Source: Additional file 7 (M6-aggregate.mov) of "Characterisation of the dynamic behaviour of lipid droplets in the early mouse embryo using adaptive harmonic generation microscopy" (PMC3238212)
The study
The authors build a harmonic generation microscope with adaptive optics and use it to image lipid droplets (LD) in living early mouse embryos without dyes, following their distribution and behaviour.

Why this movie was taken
It is a close-up of one large LD body in a cultured CD1 mouse embryo, from time-lapse imaging of morulae towards the blastocyst stage; the exact stage here is not stated, and no inhibitor is mentioned. Grey is third harmonic generation (THG) signal, unlabelled, excited at 1235 nm. Top: opacity volume rendering, with the followed body at the centre. Bottom: X-Y optical section, X-Z and Y-Z views, and a diagram of coloured planes whose colours are not explained. In a related still figure, stretching along Z is called a rendering artefact. The first frame is a text card. Images are 10 min apart; the clock reads 07h:40m in the last frame. Scale bar 5 µm.

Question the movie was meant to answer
How do the position, shape and internal make-up of a large LD body behave over several hours?

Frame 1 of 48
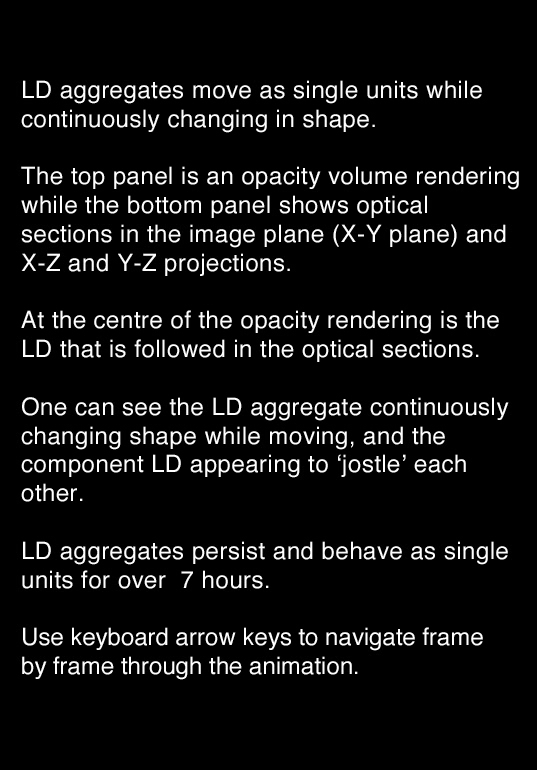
The system is the fat store of an early mouse embryo: lipid droplets in the cytoplasm of cells that, around the morula stage, are heading towards forming a blastocyst. In cells generally, each droplet is a core of neutral lipid, mostly triacylglycerol and sterol esters, wrapped in a phospholipid monolayer carrying proteins such as perilipins. Droplets exchange lipid with the endoplasmic reticulum, supply fatty acids to mitochondria when lipases act, and can be moved by motors along microtubules. Neighbouring droplets may also cling together without fusing, because the coated monolayers keep their cores apart. No dye is needed here because third harmonic light arises where optical properties change sharply, as between lipid and watery cytoplasm, although it is not strictly specific to lipid.

The experiment asks whether a large lipid body is a lasting cluster of separate droplets, and whether it travels intact while its members rearrange. A single fused drop should be rounded by surface tension, whereas a cluster can be lumpy and reshape.

This frame is only a text card, so the embryo's present state is not visible. It gives the authors' conclusion, that aggregates move as units for over 7 hours while their droplets "jostle", which the coming frames must support.

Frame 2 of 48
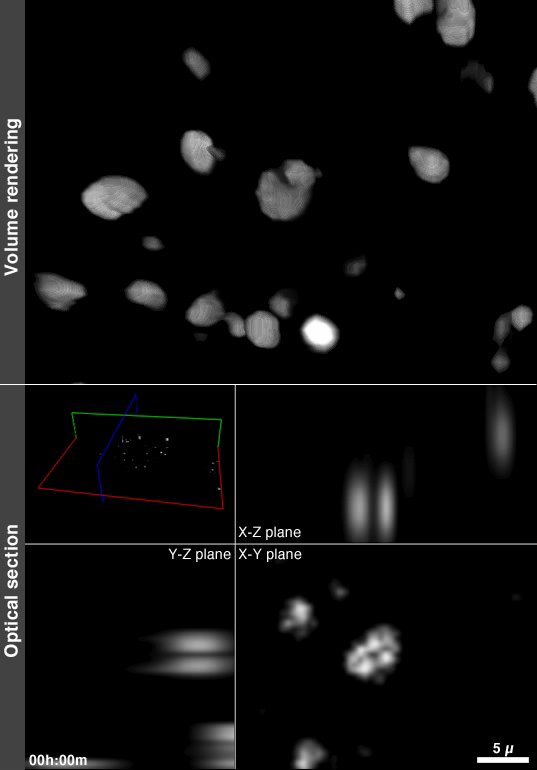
At the start of imaging, the embryo holds its fat in many separate bodies, with small ones lying among bodies several micrometres across. The followed body is about 6 µm long and looks like a cluster rather than one fused drop: its optical section resolves bright grains, each roughly a micrometre or less, with darker gaps between them, and its outline is knobbly, with a lobe set off by a cleft in the rendering. The X-Z and Y-Z views also split it into two bands, though their length along Z says little about its true height.

Probably the grains are individual droplets held together while their coated monolayers keep their cores apart. Third harmonic signal is strongest at interfaces, so some grains could instead be contact zones or edges of larger droplets. A neighbouring body is grainy too, so clustering is not peculiar to this one. This is the baseline; movement and jostling cannot be judged yet.

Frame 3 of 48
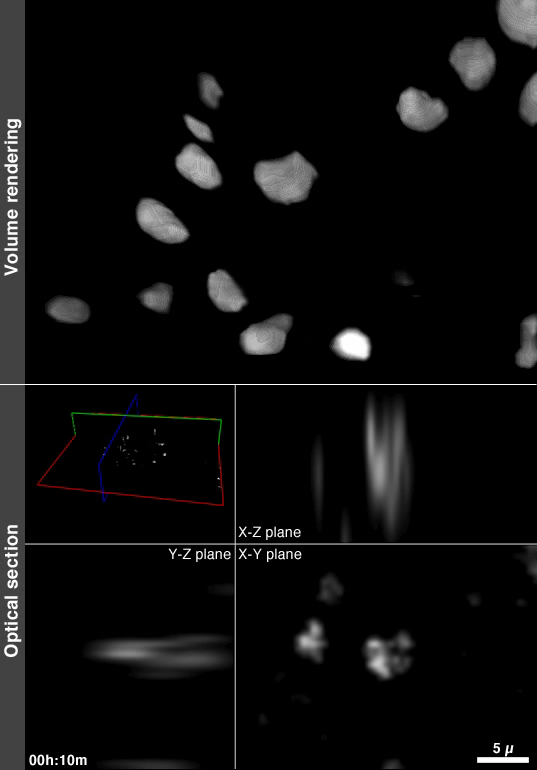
The followed body stays together as one unit over ten minutes while its apparent make-up changes, as expected if droplets in a cluster hold on to each other but can still slide. The section now shows fewer, brighter grains, with a notch separating two groups. The X-Z view shows about three streaks instead of two bands, and the rendered outline has become angular.

Some of this change may reflect depth rather than rearrangement: the signal was bunched against one edge of the imaged depth ten minutes ago and now extends well into it, still touching that edge faintly. Different droplets may therefore have come into view, so this is not yet firm evidence of jostling.

The neighbouring bodies sit in a markedly different arrangement, and the closest one in the section has shifted by a few micrometres relative to the followed body. Motor transport, cytoplasmic flow, cell shape change or embryo rotation could each produce this, and a ten-minute gap makes most neighbours hard to match. No fusion or splitting of the body is evident.

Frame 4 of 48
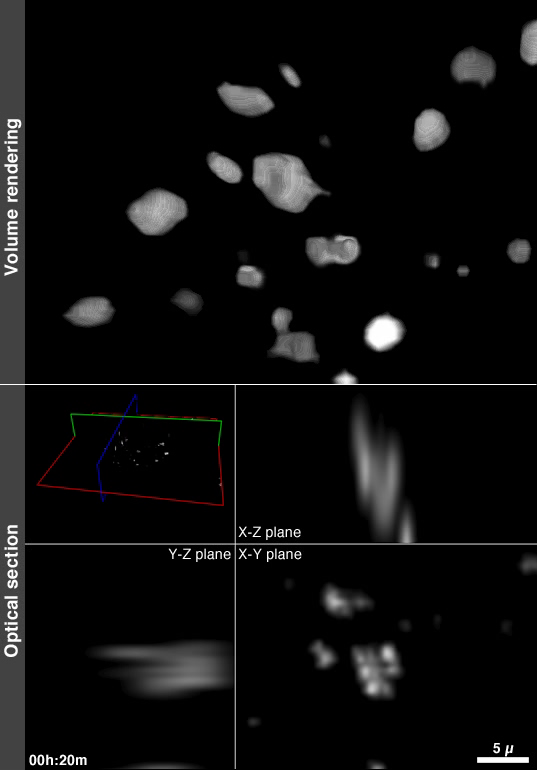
The followed body again holds together, and its make-up changes in a way that fits droplets shifting past one another inside a cohesive cluster. Its section has gone from two uneven groups separated by a notch to a compact, blocky array of roughly six to eight grains with dark gaps between them. A fused drop would be expected to look smoother and rounder, so this strengthens the cluster reading, although a tilt or depth change could also bring different droplets into the plane.

The body now also tapers to a thin point on one side, and a short separate streak lies beside it in X-Z. This may be a small droplet touching the cluster, but one time point cannot show whether it is joining, leaving or passing.

Nearby bodies have again changed arrangement and brightness, so their surroundings are mobile, cause unknown. The cluster still touches one edge of the imaged depth in both depth views, so some of it may lie out of view.

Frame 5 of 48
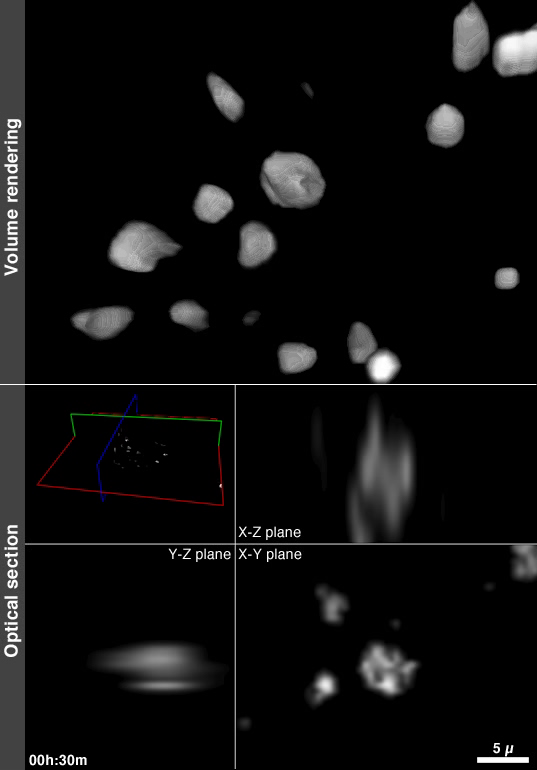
The lipid body has drawn into a rounder, more compact form while keeping a divided interior, which suggests its droplets repacked within the cluster rather than fused. Its section is now nearly circular, about 5 to 6 µm across, with a fine mesh of bright strands and spots around dark pockets. One merged drop would be expected to lose that internal structure. The mesh gives more weight to the possibility that some signal marks contacts and edges between droplets, so counting bright grains may not count droplets.

The pointed extension is gone, and so is the streak beside the body in X-Z. A small droplet may have been absorbed into the cluster or drifted away; ten-minute sampling cannot say. The rounding may be partly apparent, because the Y-Z signal now fades near the volume edge, although X-Z still reaches it.

Neighbouring bodies have rearranged again, and the nearest one in section, if the same, has moved about 3 µm relative to the cluster.

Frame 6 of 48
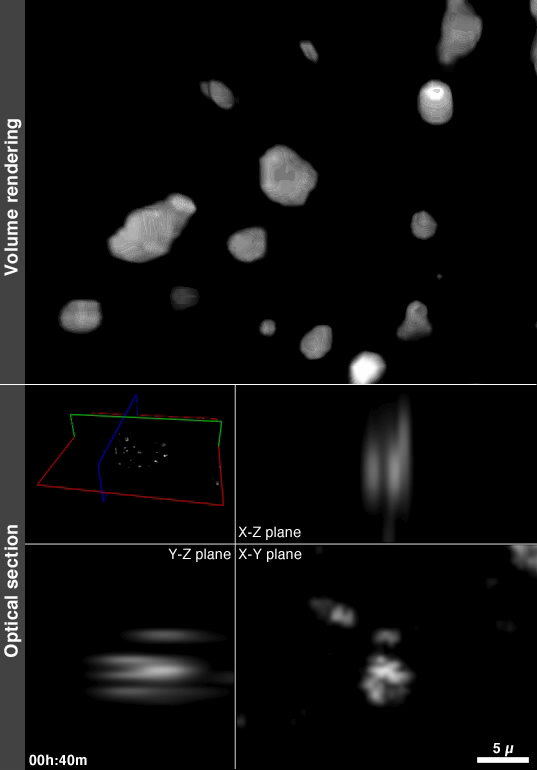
The followed cluster has not settled into the rounded form of ten minutes ago, which fits droplets that cohere but remain free to rearrange. Its section has a more irregular edge, with the strand-like mesh replaced by crowded grains. X-Z has gone from about three streaks to two main ones, while Y-Z now separates three bands. Depth or tilt could contribute, but the body remains about 5 µm across, without evident fusion or breakup.

A small body roughly 2.5 µm wide now lies about 1 µm beyond the cluster's edge. A dark gap in section and a separate Y-Z streak show it has not joined. It may be the faint spot seen nearby before, brought closer or better into the plane.

Elsewhere, a pointed body has become longer with a bright end cap, while a separate body beside it is missing. They may have docked, but overlap along the viewing direction could look similar.

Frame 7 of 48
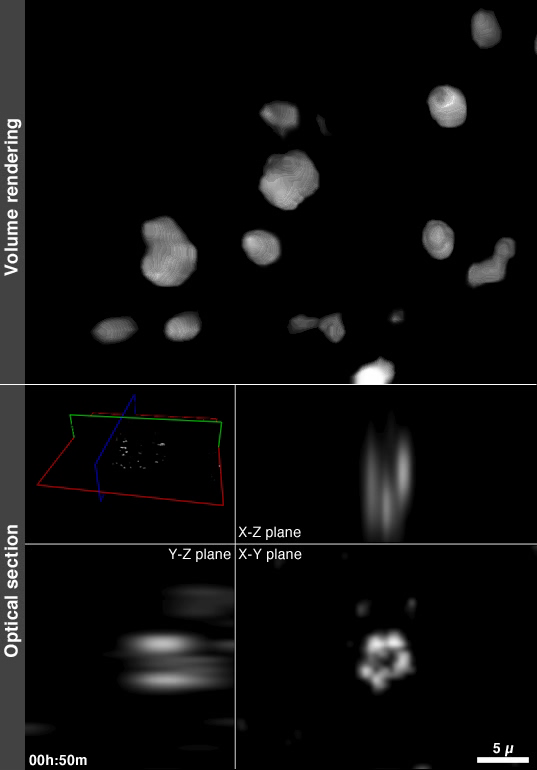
The droplets in the followed cluster appear to have repacked around a gap, another change of internal order without loss of the whole. Its section is now a ring of about six to eight bright grains around a dark centre, still roughly 5 µm across, and Y-Z agrees with two strong bands flanking a weaker middle. The dark centre may be cytoplasm between droplets, a droplet lying out of plane, or the interior of a larger droplet, since uniform lipid gives little third harmonic signal. In X-Z, three streaks peak at different heights, so the grains probably sit at different depths, and a small tilt could also reveal such a ring.

The small body seen 1 µm from the cluster is no longer there. Two fainter spots lie about 2 µm beyond the edge, but neither can be matched to it, so joining is not shown.

The large pointed neighbour, if the same body, is now shorter and two-lobed, suggesting that it too can reshape.

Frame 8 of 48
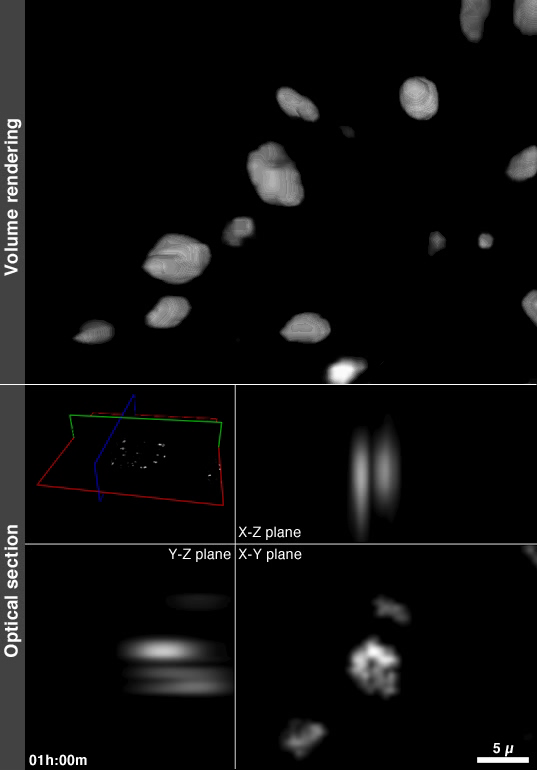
The followed cluster has lost its ring-like order within ten minutes, as expected if its droplets keep repacking while still adhering to one another. The dark centre is now filled by a mesh of grains and small gaps, and the section remains about 5 µm across. A large droplet at the core should have persisted, so a transient gap or a change of plane is now likelier. The rendered outline has become longer and notched. X-Z has gone from three streaks to two, and Y-Z now shows one strong band beside two weaker ones, so the change extends through depth, though tilt could contribute.

A grainy body about 3 to 4 µm long lies near the cluster where two faint spots were, still separated by a dark gap. The spots may have come together, or this may be another body entering the plane.

Several surrounding bodies shifted roughly the same way, suggesting flow or whole-embryo drift, but the large neighbour shifted oppositely, so some movement is probably local.

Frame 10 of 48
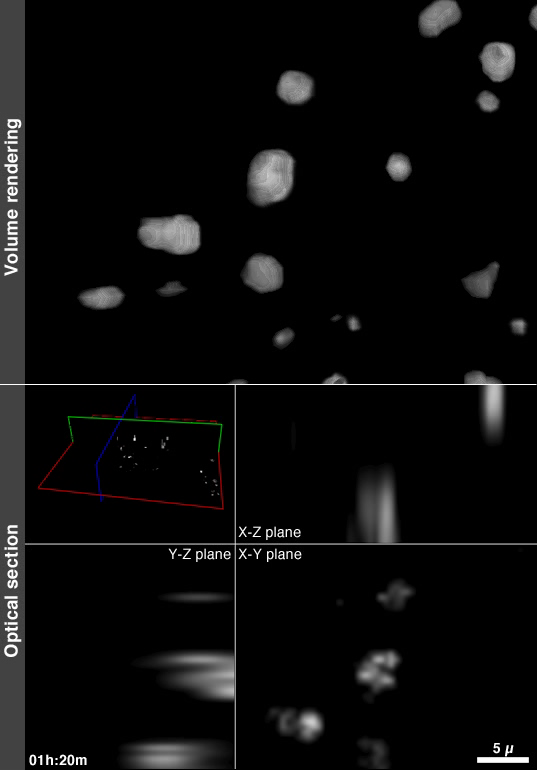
The followed cluster first stretches and then draws in again over twenty minutes without splitting, consistent with droplets that slide past one another while still adhering. At 1h10m its section narrows to about 4 by 6 µm, with distinct grains strung lengthwise and one nearly set apart at the end. By 1h20m that grain is no longer isolated, and six or seven grains crowd into a knobbly patch about 4 µm across.

The smaller section need not mean lost lipid. The X-Z and Y-Z signals now press against the volume edge, so the cluster has shifted in depth relative to the imaged volume and may be partly cut off. Another body in Y-Z lies well inside that edge, so bodies occupy different depths, but stage drift is not excluded.

The grainy body near the cluster, if the same one, has not joined: its gap widens from roughly 1 to 4 µm. Closeness alone evidently does not commit droplets to clustering. The large neighbour also changes outline, from pointed to blocky.

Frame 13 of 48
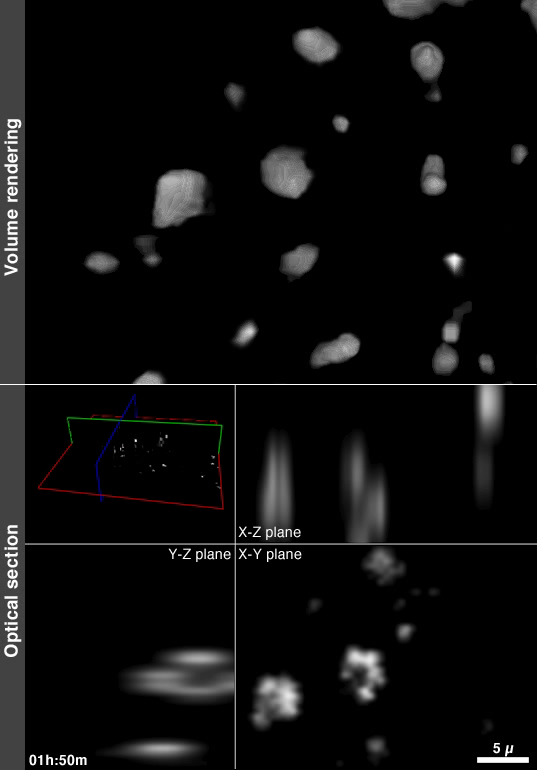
The followed cluster keeps cohering while its droplets rearrange: over thirty minutes its section goes from broad and notched, to drawn out at about 4 by 6.5 µm, to a more compact ring around a dark gap. A similar ring appeared an hour ago and vanished within ten minutes, so gaps probably open and close as droplets shift, though tilt could expose the same one twice. The signal now reaches further into the volume in X-Z, with two bands peaking at different heights. That supports partial cut-off, rather than lipid loss, for the smaller section at 1h20m.

The large neighbour also repacks, from an uneven pair of lobes to a compact array of grains. It shifts stepwise about 3 µm past the followed cluster yet stays roughly 9 µm away, while another body beyond the cluster moves off. These differing displacements fit local cytoplasmic movement or cell deformation better than rigid embryo rotation, but the driver is not visible. No fusion or splitting is evident.

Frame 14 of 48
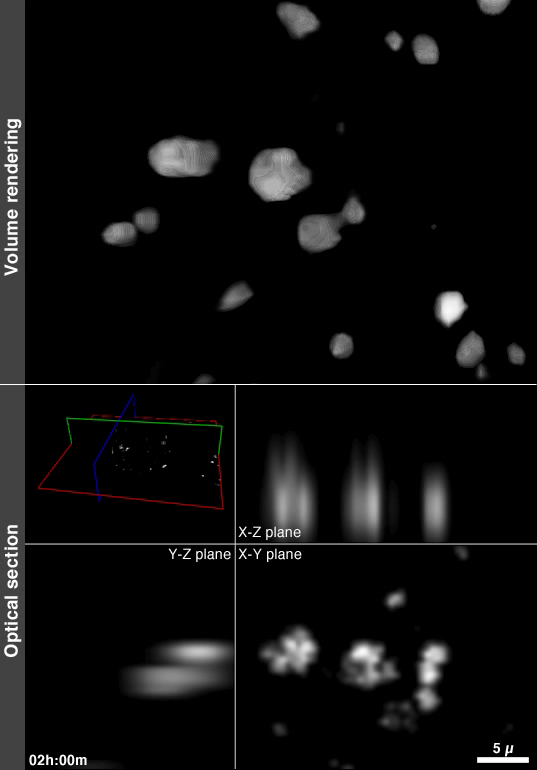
The followed cluster probably travelled as a unit while its droplets repacked. The large neighbour, the grainy body beyond the opposite flank and a small droplet, if matched correctly, all shift about 3 to 5 µm the same way relative to it. Since the view keeps the cluster centred, its own movement the other way is one explanation. Whole-embryo translation would cancel out, and rotation should send bodies on opposite sides in opposite directions, but local flow around the cluster remains possible.

Within the cluster, the ring around the dark gap has closed up into a bright cap of grains, a dimmer mesh and a side lobe, and the section's long axis has turned by roughly 50°, though its outline is now too nearly round for the angle to mean much. Tilt could contribute.

The large neighbour gains a side lobe, its X-Z streaks going from two to three, and now lies within about 2.5 µm, edge to edge. A chain of three grains appears about 2 µm from the cluster, arriving or entering the plane. None has joined.

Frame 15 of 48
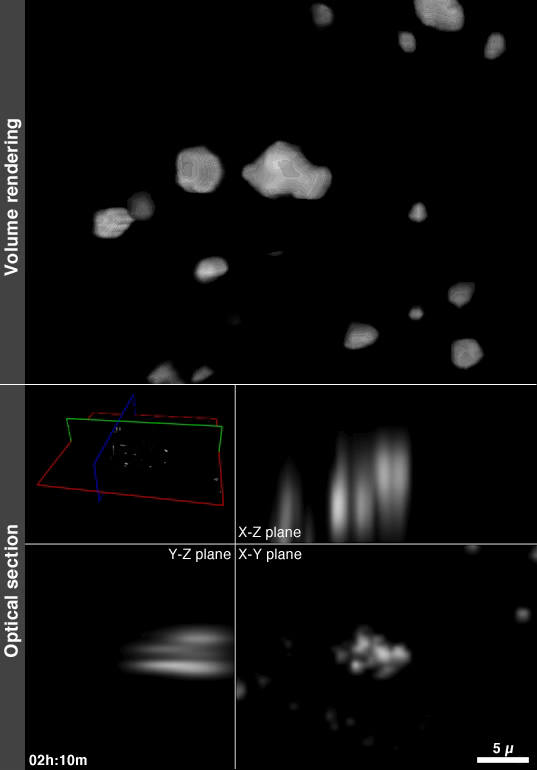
The followed cluster has become larger and lumpier, probably by taking on droplets, though rearrangement is possible. Its section lengthens from about 5.5 to 7.5 µm, with grains spread through an open mesh, and its rendered outline, which includes material at all imaged depths, also grows by about a third, so a change of section plane alone does not explain it. X-Z now separates about four streaks instead of two, and the pair on one side peaks at a different height from the rest, so that part probably sits at another depth.

The three-grain chain on that side is gone from the section, and the rendered cluster has a new lobe there, while the rendered body with a bud near that flank has also vanished. Docking is therefore plausible, and it is the clearest candidate so far, but neither its approach nor contact was caught. Tilt or internal repacking could also produce the lobe.

The large neighbour also leaves the section, yet a rounder rendered body and an X-Z streak remain about where it was. It has probably changed depth rather than disappeared or joined.

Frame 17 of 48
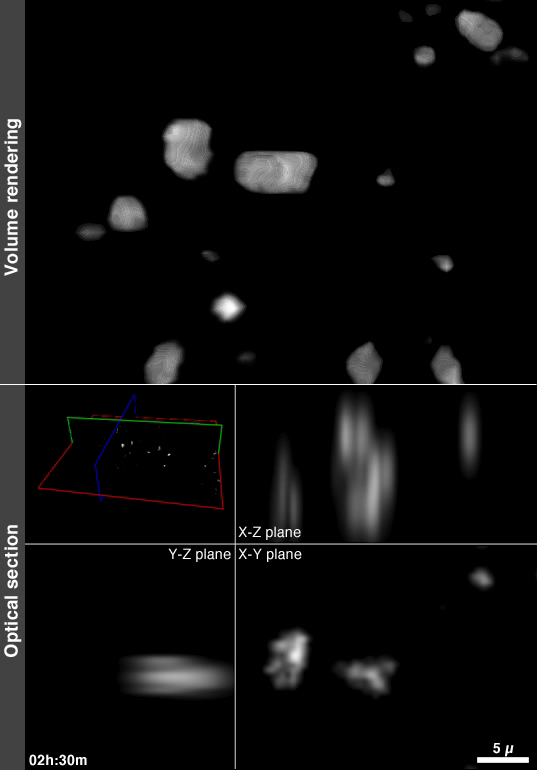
The followed cluster keeps its droplets together while reorganising them in depth. At 2h20m it spreads to nearly 9 µm in section, with ten or so grains around several dark gaps and a rendered cleft between two lobes; ten minutes later the section is a ragged patch of about 5 to 6 µm. Lipid loss is not implied, since the rendered outline, which includes material at all imaged depths, hardly shrinks while the section falls to less than half its area, and X-Z now shows two staggered groups of streaks. The side that lay deeper or shallower at 2h10m has swapped with the other, so the cluster has probably rolled or its droplets have slid past one another. Part of it still meets one edge of the imaged depth.

No three-grain chain reappears beside the cluster and no fragment visibly leaves, which keeps docking plausible without proving it.

The large neighbour returns to the section, first partly, then as a grainy body about 4 by 6 µm, supporting the earlier depth-change reading. It stays about 2 to 3 µm from the cluster throughout, so even two large clusters this close need not merge.

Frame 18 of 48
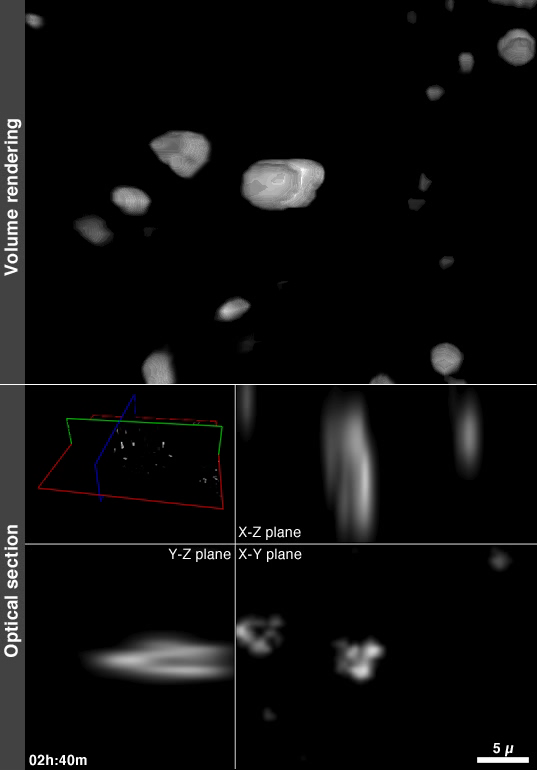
The followed cluster's droplets probably repacked again without the cluster coming apart. Its section goes from a ragged patch of about 6 by 4 µm to a more compact block of about 5 by 4 µm, with two prominent grains on one side and dark gaps between the rest. In X-Z, the two staggered groups seen ten minutes ago now align into nearly continuous streaks, while Y-Z shows bands that converge at one end and extend further into the volume. This combination suggests realignment through depth, although a tilt or depth shift of the whole cluster could contribute.

The large neighbour opens from a dense array into grains around dark gaps, though it is partly cut off by the section's edge. Its gap from the followed cluster widens from about 2 to 5 µm, so this close approach ended without joining. A small body on the opposite flank also moves away by roughly 2 µm. Simple translation cannot separate both from the cluster, so cytoplasmic flow or cell deformation is plausible, but the driver remains unseen.

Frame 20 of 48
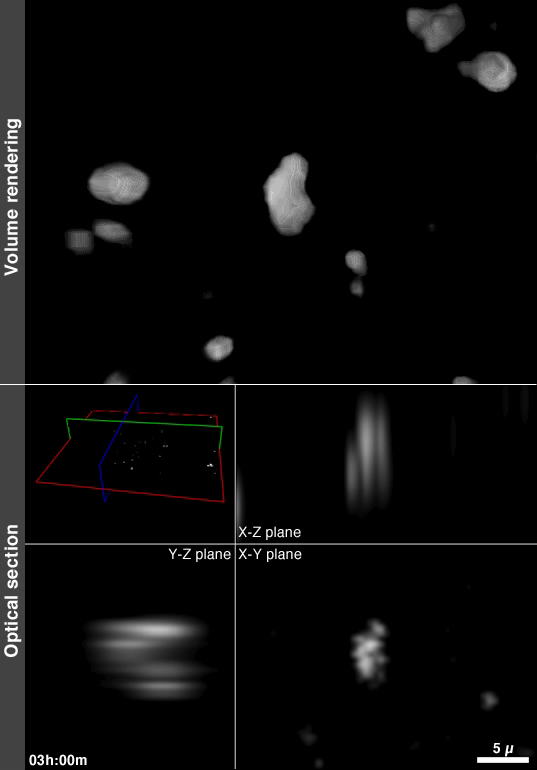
The followed cluster moves in depth and turns or repacks as a coherent body, its long axis swinging by roughly 65° between 2h50m and 3h00m while it remains one piece. Its section first stretches to about 6 by 4 µm, then becomes about 6 by 3.5 µm along the new axis, with Y-Z showing about four bands instead of three. Rigid rotation alone could produce this, because individual grains cannot be matched across ten minutes. The signal leaves the depth edge it had touched for almost the whole movie, and now ends within the imaged volume in both depth views, so this waisted, lumpy outline should be close to the cluster's real shape. The shift carries the cluster away from that edge, but embryo or stage movement could carry it too.

The large neighbour recedes and leaves the section, though a body matching it persists in the rendering. A two-grain body about 3 to 4 µm from the cluster at 2h50m is absent there at 3h00m. Its fate is unclear, and no fusion or splitting is evident.

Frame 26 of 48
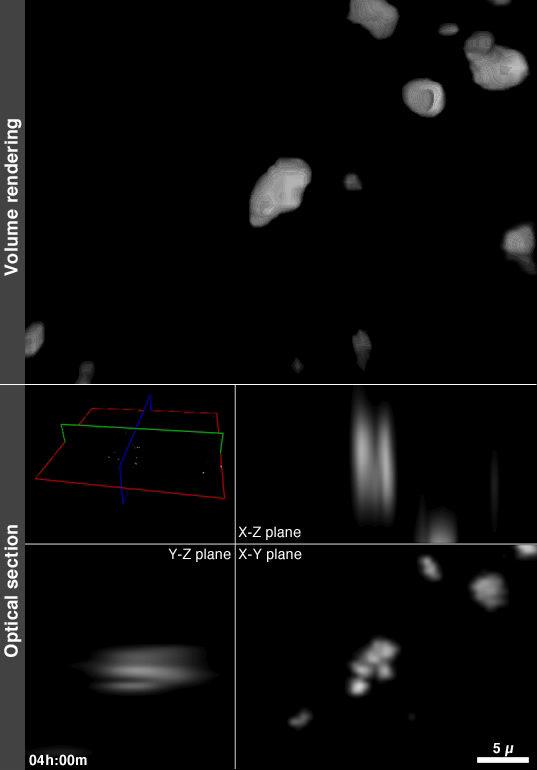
The followed cluster stretches and then draws back in, staying one piece, as adhering droplets that can slide would. By 3h20m its section reaches nearly 9 µm, with two groups of grains across a narrow waist. It stays drawn out until 3h40m, then is about 6 µm long at 3h50m. At 4h00m about six distinct grains with dark gaps persist, which argues against fusion. After a further turn of about 45° by 3h10m the long axis keeps roughly one direction, so internal repacking explains the later changes better than repeated rolling in the plane. Depth shifts could still contribute.

A rendered arm at 3h30m is followed by a separate two-lobed body near the same end. Shedding is possible, but a passing body at another depth would look similar.

The cluster also appears to be travelling: the planes in the diagram, which seem to follow it, drift sideways and through the imaged depth over this hour. Embryo or stage drift could carry it. Neighbours on opposite flanks first move apart, however, which also needs cytoplasmic flow or cell deformation. Between 3h40m and 3h50m several appear to shift together relative to the cluster, possibly because the cluster itself moved.

